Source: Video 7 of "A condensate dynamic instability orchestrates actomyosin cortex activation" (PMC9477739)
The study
The authors film the cortical layer, just beneath the cell membrane, of C. elegans oocytes during the oocyte-to-embryo transition, when the first active actomyosin cortex forms. Much of the work uses oocytes isolated from the mother, which can mature without fertilization, imaged by TIRF-type microscopy. They measure cortical actin and its regulators over time.

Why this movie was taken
It gives a higher-resolution view (SIM-TIRF, structured illumination plus TIRF) of a C. elegans oocyte cortex. Red is LifeAct::mKate, which labels F-actin; green is NMY-2::GFP, non-muscle myosin. One panel, one oocyte; no RNAi or drug treatment is mentioned. The printed clock runs from 0 to 15 sec over 158 frames (about 0.1 s per frame if evenly spaced). The printed scale bar is 5 µm, although the caption says 10 µm; the caption also gives the time stamp as min:s, but the frames show seconds. The exact stage of maturation, and whether this oocyte was isolated, are not stated.

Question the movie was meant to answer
How are F-actin and non-muscle myosin arranged at the oocyte cortex, and how does each change over time?

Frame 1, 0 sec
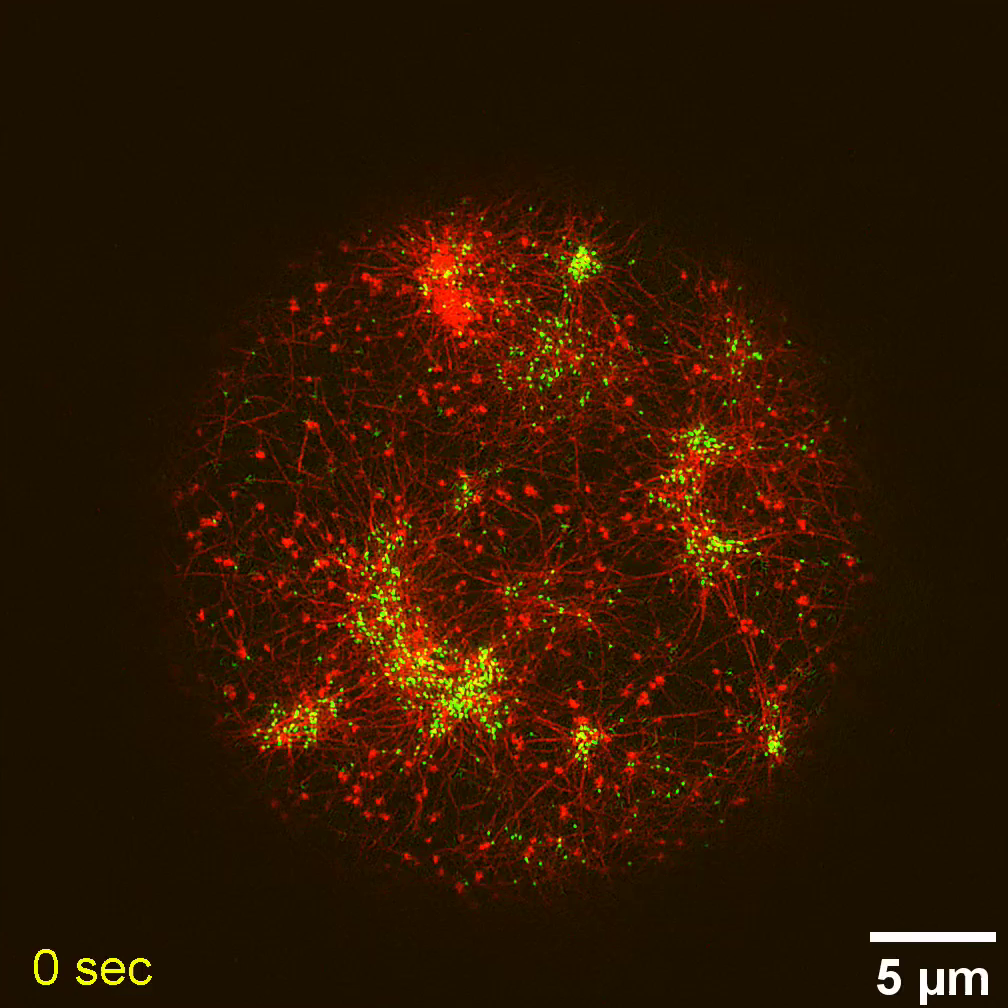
The oocyte's cortex is a thin sheet of F-actin, crosslinkers and non-muscle myosin II beneath the membrane. NMY-2 assembles into bipolar minifilaments that pull on actin filaments, generating the tension later used for cytokinesis and polarizing flows. In C. elegans embryos, RhoA drives this in pulses, activating both myosin and the formin that elongates unbranched filaments, whereas Arp2/3, switched on by WASP-family proteins, builds branched actin. The movie asks how the two components are arranged while this cortex is active, and how quickly each changes over 15 seconds.

The cortex already has a working, patchy actomyosin network. NMY-2 puncta, probably minifilaments or small groups of them, crowd into a curved band and several smaller foci, leaving much of the cortex sparse. Long actin filaments and bundles radiate from these foci and link some neighbours, an aster-like layout expected where myosin gathers filaments, though one frame cannot show contraction. Between them lie many compact F-actin puncta, mostly without NMY-2. These may be the short-lived, branched-actin condensates rich in N-WASP described at this transition, but neither N-WASP nor Arp2/3 is labelled here. One large actin-dense patch holds comparatively little myosin, so actin accumulation and myosin recruitment are not strictly coupled.

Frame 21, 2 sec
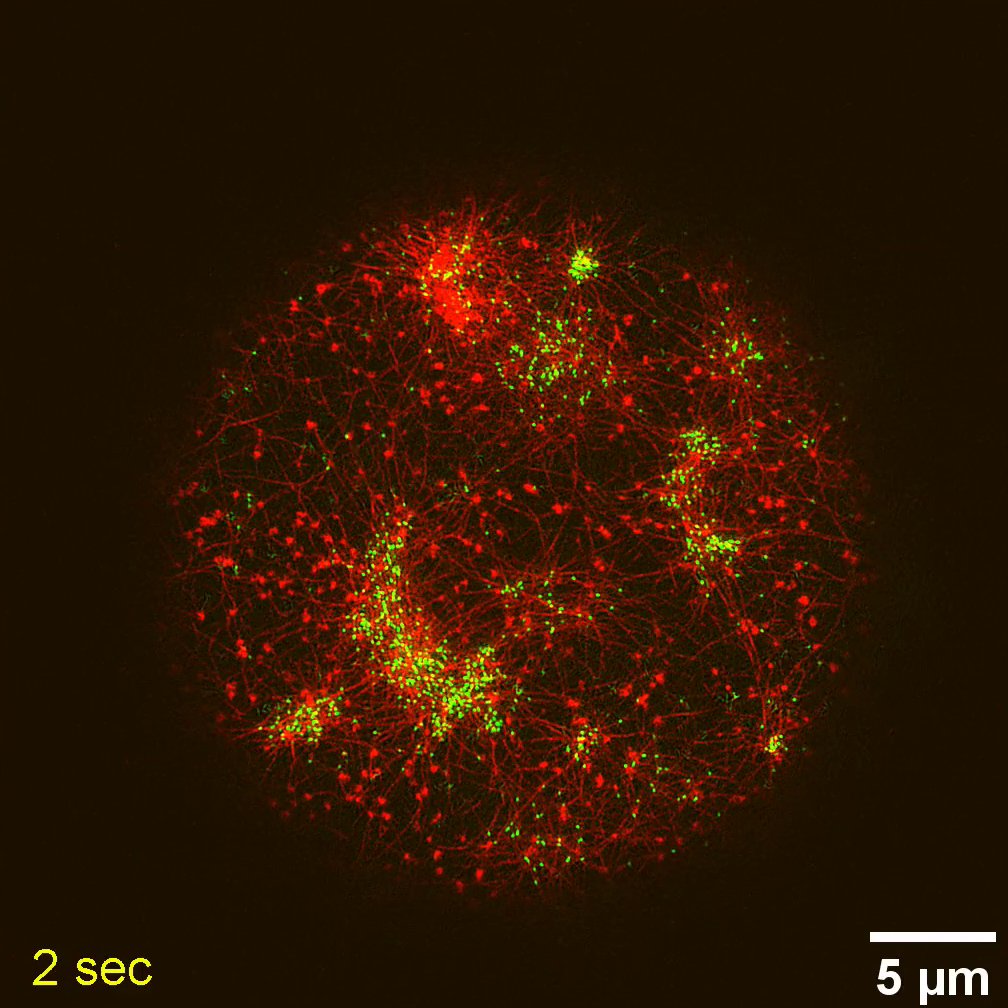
Myosin turns over focus by focus, and one focus is visibly contracting. The small NMY-2 focus near the middle of the cortex loses more than half its signal within about a second and two thirds by 2 seconds, and its short actin aster loosens with it. Two compact foci near the lower edge fade too, and the arc opposite the curved band loses nearly a fifth of its puncta while keeping its outline. The whole-cortex NMY-2 signal barely changes, so bleaching cannot explain these local losses. Probably the minifilaments disassembled or detached locally as activating RhoA or myosin phosphorylation fell. Tilting out of the thin TIRF layer is an alternative, though actin puncta beside the central focus stay visible.

The elongated focus on the outer side of the curved band is pulling together. Its NMY-2 and actin move as one, at nearly 0.1 µm/s at its outer end and more slowly nearer the band, so it shortens and shifts toward the band. That is what minifilaments working on shared filaments should do. Most of the cortex hardly moves (about 0.02 µm/s), so this contraction is local. Nearly nine in ten compact actin puncta last the two seconds, mostly without gaining myosin.

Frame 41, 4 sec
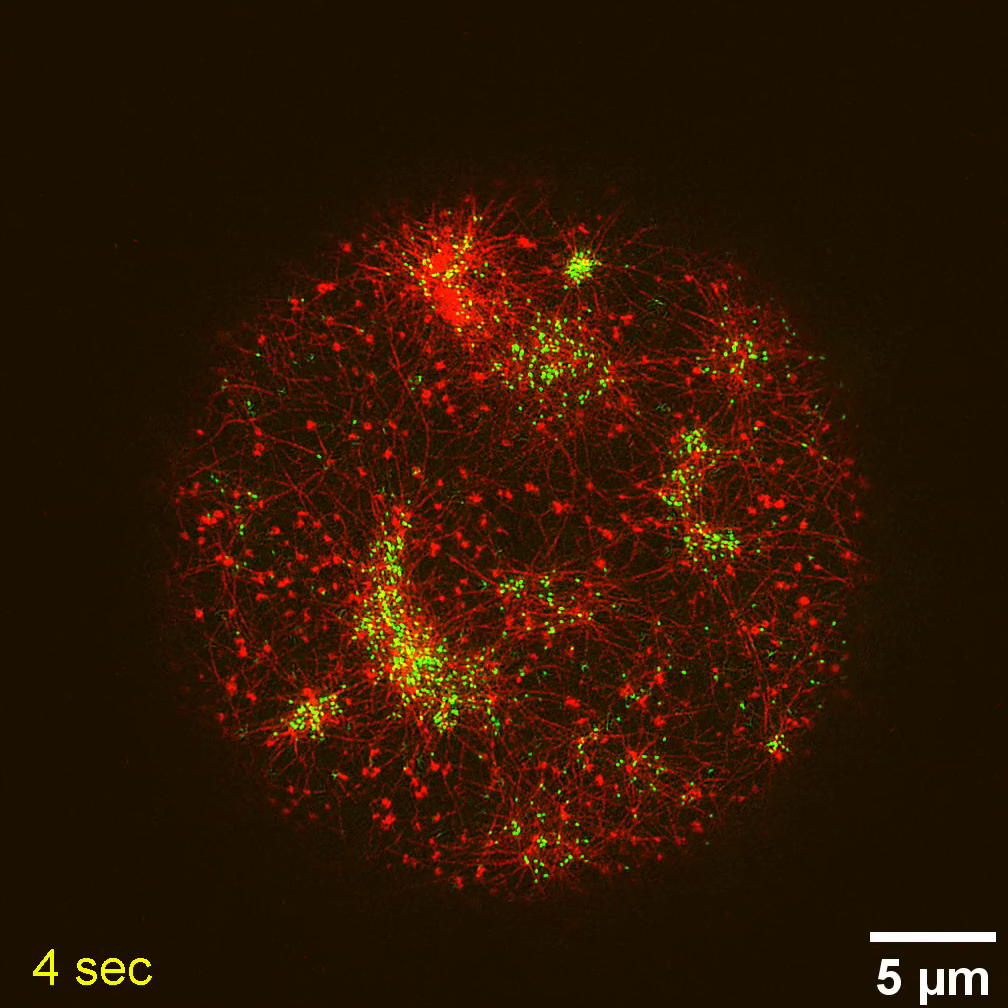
The cortex is now dismantling part of a large myosin domain, so turnover is not limited to small foci. The inner, hook-like end of the curved band loses about half its NMY-2 signal over two seconds, while the rest of the band stays dense. Puncta and filaments in the hook move toward the band at only about 0.02 µm/s, far too slowly to clear a strip several micrometres long, so minifilament disassembly or detachment explains the loss better than contraction. F-actin filaments still cross the thinning hook, and its actin falls a little more slowly than its myosin. In the small focus beside it, nearer the lower edge, about three quarters of the myosin has gone since the start, and actin and myosin fade together.

By contrast, the focus on the band's outer side keeps contracting toward the band and becomes a compact aster. The myosin cluster beside the actin-dense patch gains puncta. Near the oocyte edge beyond the band and at the lower edge, filaments are already thickening while myosin is only starting to accumulate. Neighbouring regions are therefore in opposite phases, perhaps reflecting RhoA activity changing at different times; RhoA is not labelled here. Many compact actin puncta in the central cortex persist, still largely without myosin.

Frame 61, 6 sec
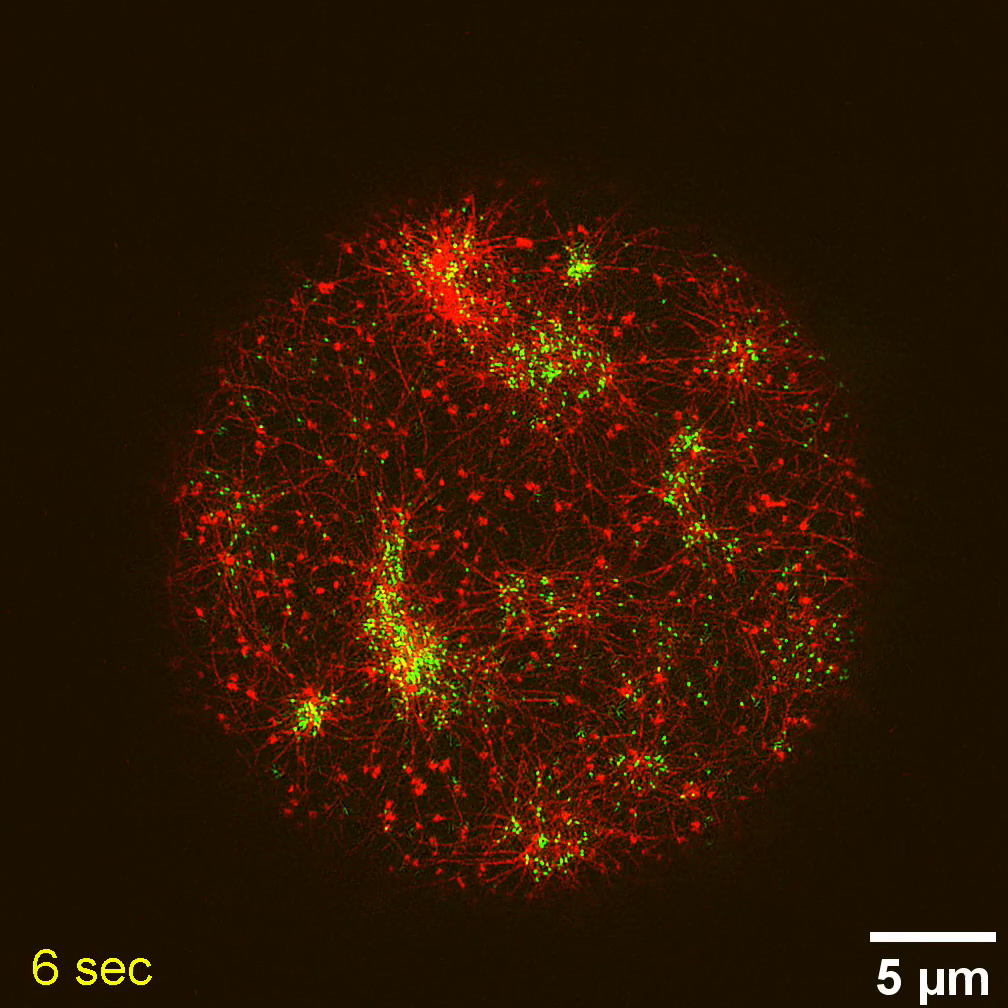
The cortex is now adding myosin in some regions while removing it in others. Near the edge below the opposite arc, scattered NMY-2 puncta about double in two seconds in cortex that held few before, and the same happens at the edge beyond the curved band. They appear dispersed and separate rather than streaming in from a neighbouring domain, so minifilaments probably assemble there or are captured from the cytoplasm. At the lower edge an aster gains filaments and myosin, while the two foci that were fading nearby stay nearly empty. The arc's lower end loses puncta.

The hook of the curved band is almost cleared and its core has stopped gaining myosin, so the band is now shrinking mainly by losing its fringe. The focus on its outer side finishes a real contraction: it is now about half its first width, with actin still sliding inward at up to 0.1 µm/s along its outer arm. Flow at this speed accounts for only part of the shrinkage, so loss of outlying puncta contributes. Dispersed assembly, contraction and loss resemble phases of RhoA-driven pulses in embryos, but no single domain has yet shown the full sequence.

The actin-dense patch keeps its actin and slowly gains NMY-2 puncta.

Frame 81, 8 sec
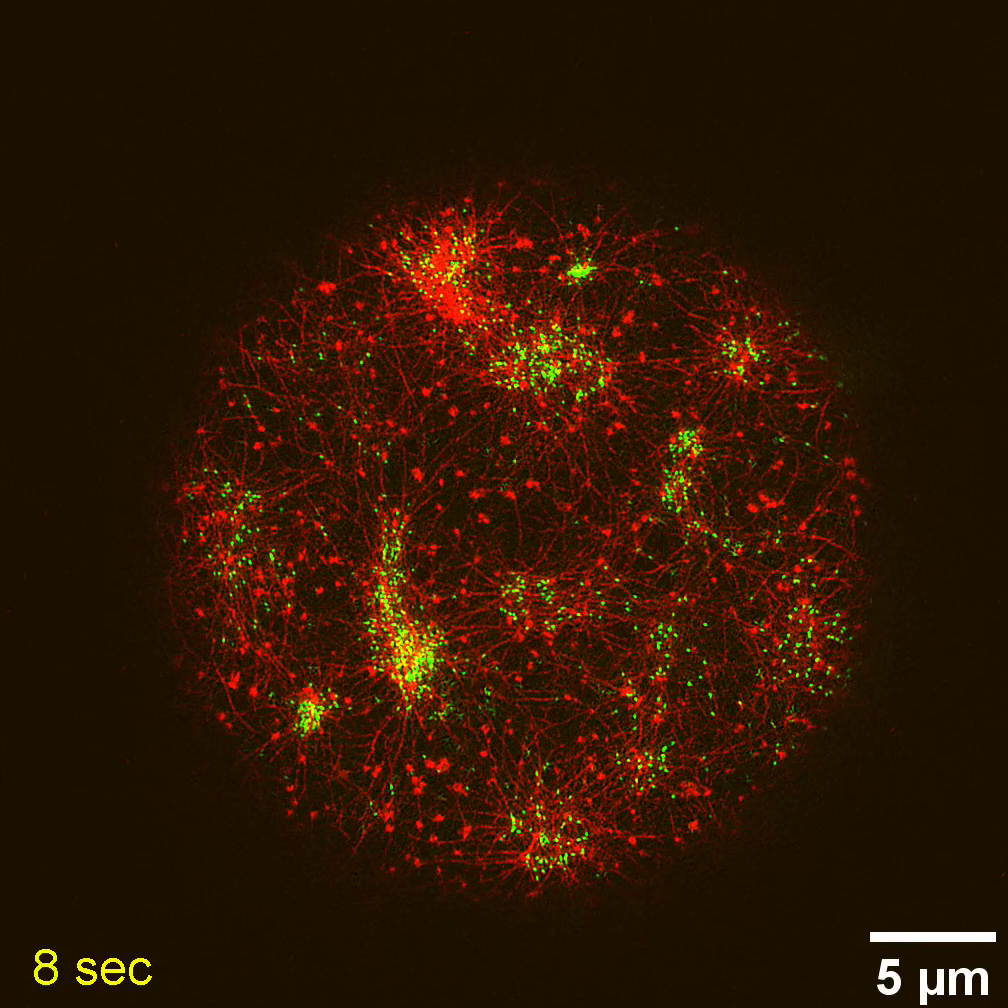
The cortex keeps moving its myosin from old domains into new ones, and the old domains shrink mainly by losing their margins. The curved band's hook empties almost completely, leaving a dense lower core with a narrow tail. The core itself doesn't gain: both its NMY-2 and its F-actin fall slightly. Puncta in the tail move by no more than about 0.02 µm/s, so selective loss of outlying minifilaments, rather than contraction, gives the band its compact shape. The focus on the band's outer side has nearly stopped moving and holds as a tight cluster. The compact NMY-2 knot beside the actin-dense patch keeps its size and slowly dims.

Below the opposite arc, the scattered NMY-2 puncta form a fuller cluster among filaments that look more radial, so this domain shows recruitment followed by the start of aster organization. The domain at the oocyte edge beyond the curved band gains about half again as many puncta, within actin that had already thickened. The arc's lower end keeps shedding myosin, leaving a sparse string of puncta, some probably still bound to filaments. The actin-dense patch keeps its dense core and holds a growing number of NMY-2 puncta.

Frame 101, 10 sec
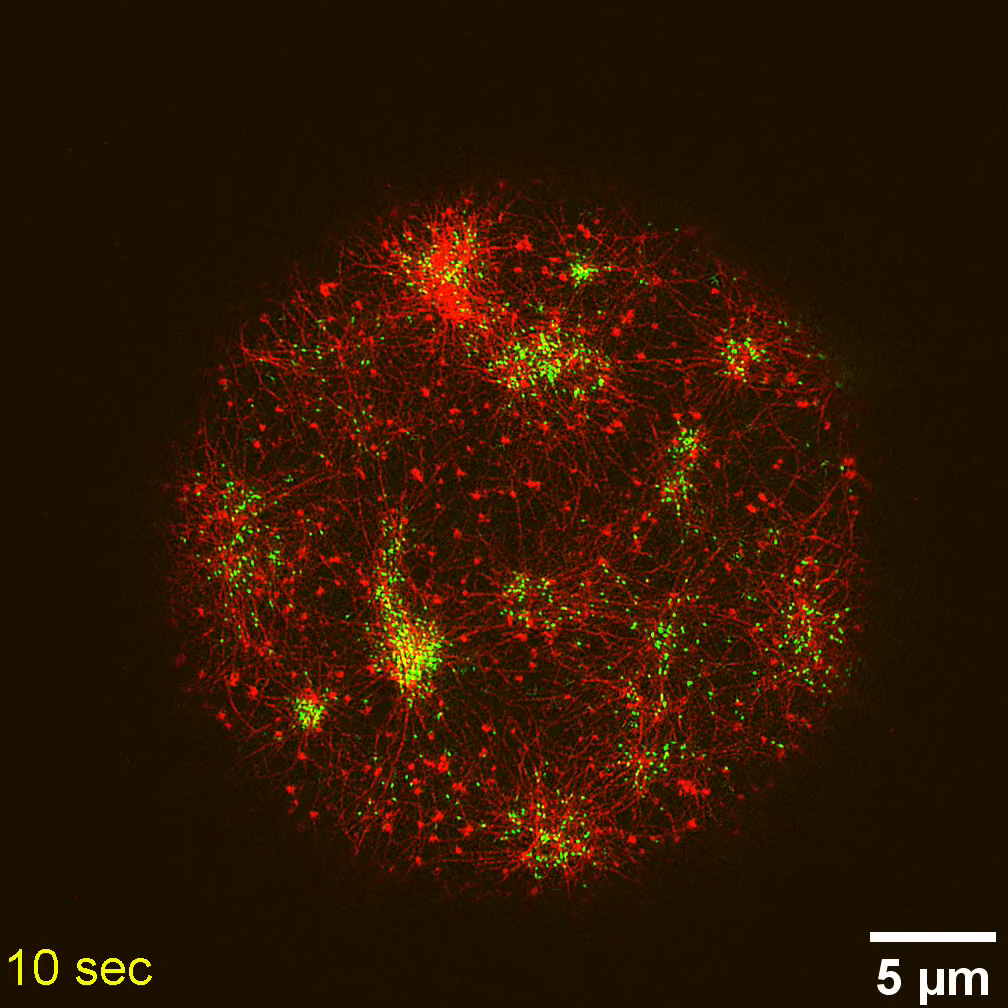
The cortex is running different stages of myosin turnover side by side. The opposite arc loses its trailing string of puncta and shrinks to a narrow remnant. The curved band's tail loses over a quarter of its NMY-2, and its actin mesh is thinning as well, while the lower core stays dense. The compact knot near the actin-dense patch dims only slightly and keeps its size, so compact foci don't all disperse on one schedule.

The domain at the oocyte edge beyond the band fills further. Separate puncta appear among thickening filaments in the sparse cortex between it and the actin-dense patch, in the column of cortex below the arc, and beside the lower-edge aster. They appear in place, which suggests new recruitment rather than spreading from a neighbour.

The compact actin puncta also turn over: some near the edge beyond the arc shrink or vanish while others persist nearby, and only about a third of those present at the start can still be followed. That fits transient actin assemblies like the N-WASP-rich cortical condensates described in these oocytes [PMC11648614], though their regulators are unlabelled here.

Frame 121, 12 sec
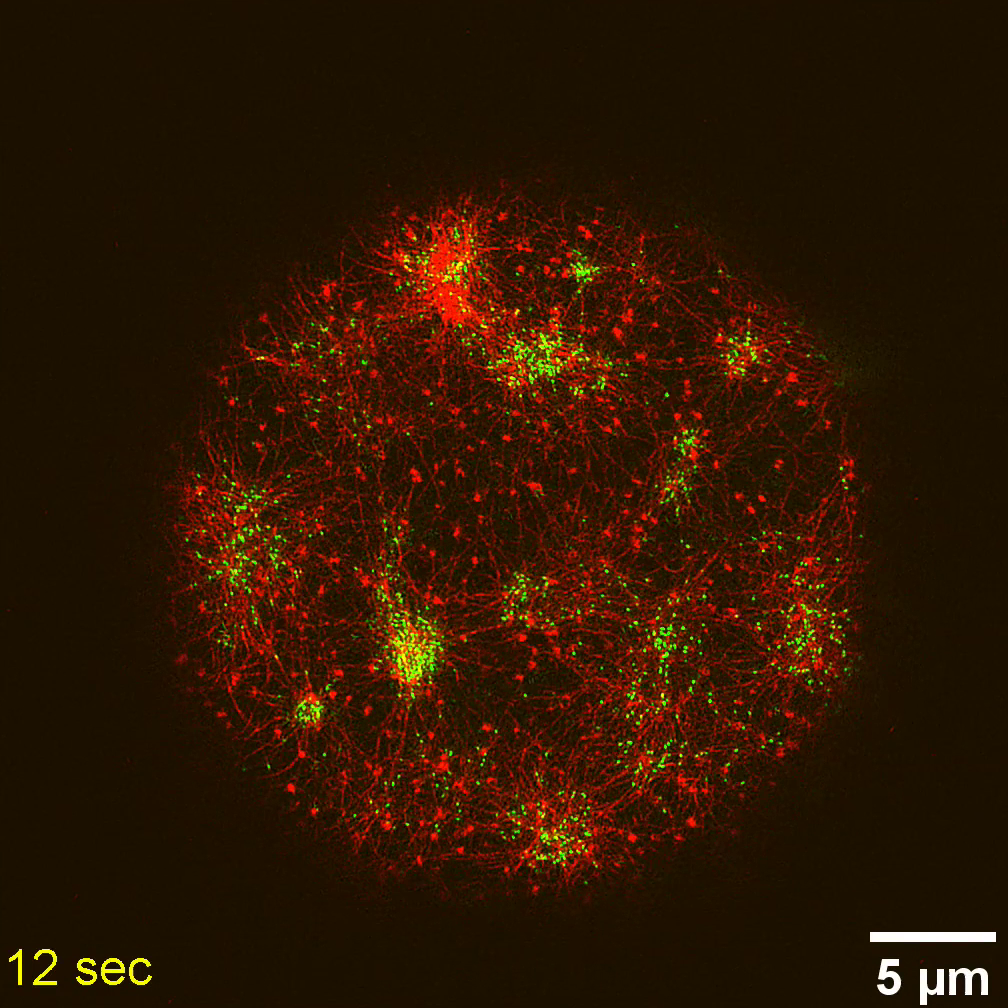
The cortex is building new actomyosin domains in areas that were sparse as older ones recede. In the cortex between the central focus, the domain below the arc and the lower edge, NMY-2 puncta multiply in place within a mesh of filaments that had already thickened. Puncta and filaments also multiply beside the lower-edge aster, toward the curved band. The edge domain beyond the band fills, and its filaments look more radial. In most of these new domains the rise in actin runs a second or more ahead of the rise in myosin. RhoA could produce that order if formin elongates filaments before minifilaments assemble on them, though neither RhoA nor formin is labelled.

The curved band's tail keeps thinning while its core stays compact without gaining myosin. Tail puncta move toward the core at only about 0.01 µm/s, so tail myosin is lost by disassembly or detachment rather than pulled inward. Both small clusters of the arc remnant fade by about a third.

The compact knot near the actin-dense patch still persists. The patch itself stays actin-rich with more interspersed myosin, suggesting that its actin is renewed or lost more slowly than in the fading domains.

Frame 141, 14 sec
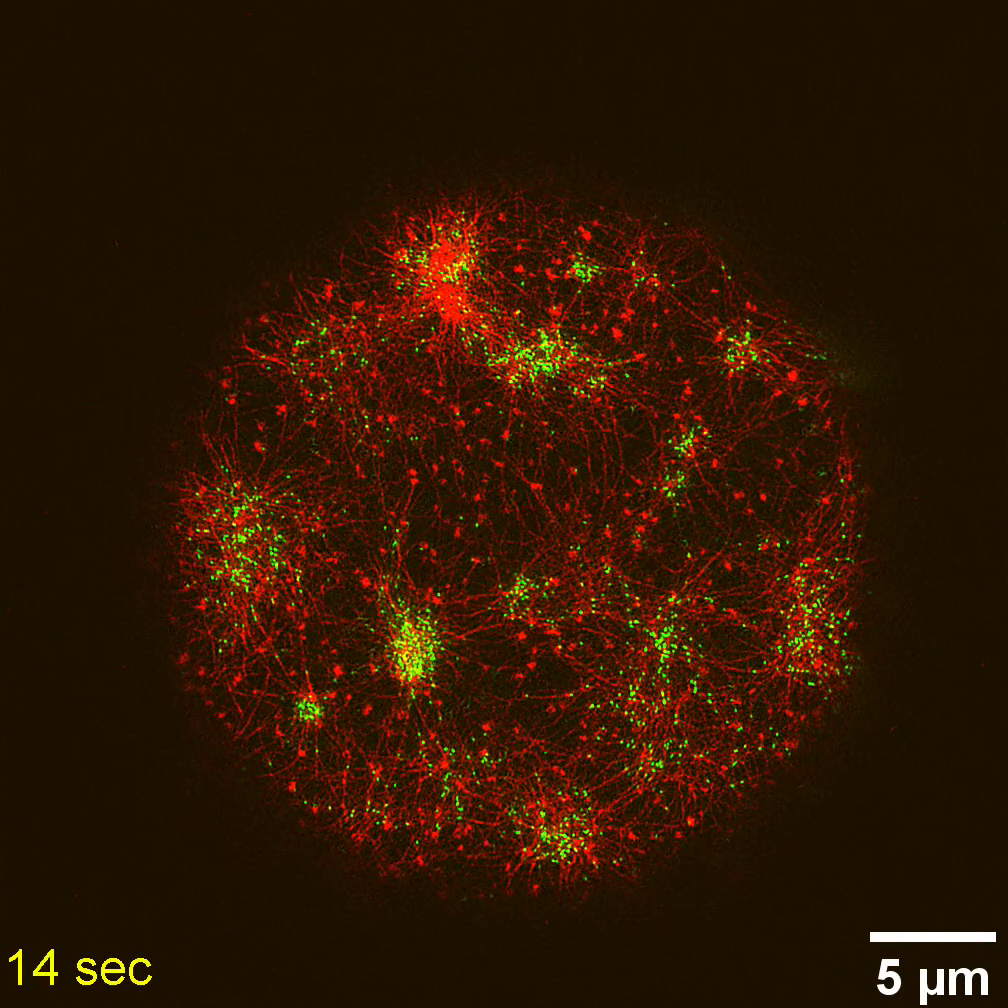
The cortex is finishing the clearance of an old myosin strip while filaments organize around newer domains. The curved band's tail loses about half of its remaining NMY-2 over two seconds, the end of a decline several seconds long, and only a few puncta are left. A few filaments still run through the strip, but its actin mesh began to thin before its myosin did and has mostly gone, so here actin loss did not wait for myosin to leave. The core holds its place and slowly dims without gaining the lost puncta, so disassembly or detachment remains likelier than inward transport. The arc remnant thins between its two small clusters.

Filaments around the edge domain beyond the band become longer and more radial, with plentiful myosin among them. Between the curved band and the lower-edge aster, puncta gather into another new domain. Below the myosin cluster beside the actin-dense patch, long, roughly parallel filaments cross the central cortex where NMY-2 is scarce. Formin-driven elongation could produce them, as could alignment by tension from neighbouring domains; neither formin nor tension is measured here. The actin-dense patch keeps two dense cores with filaments fanning outward.

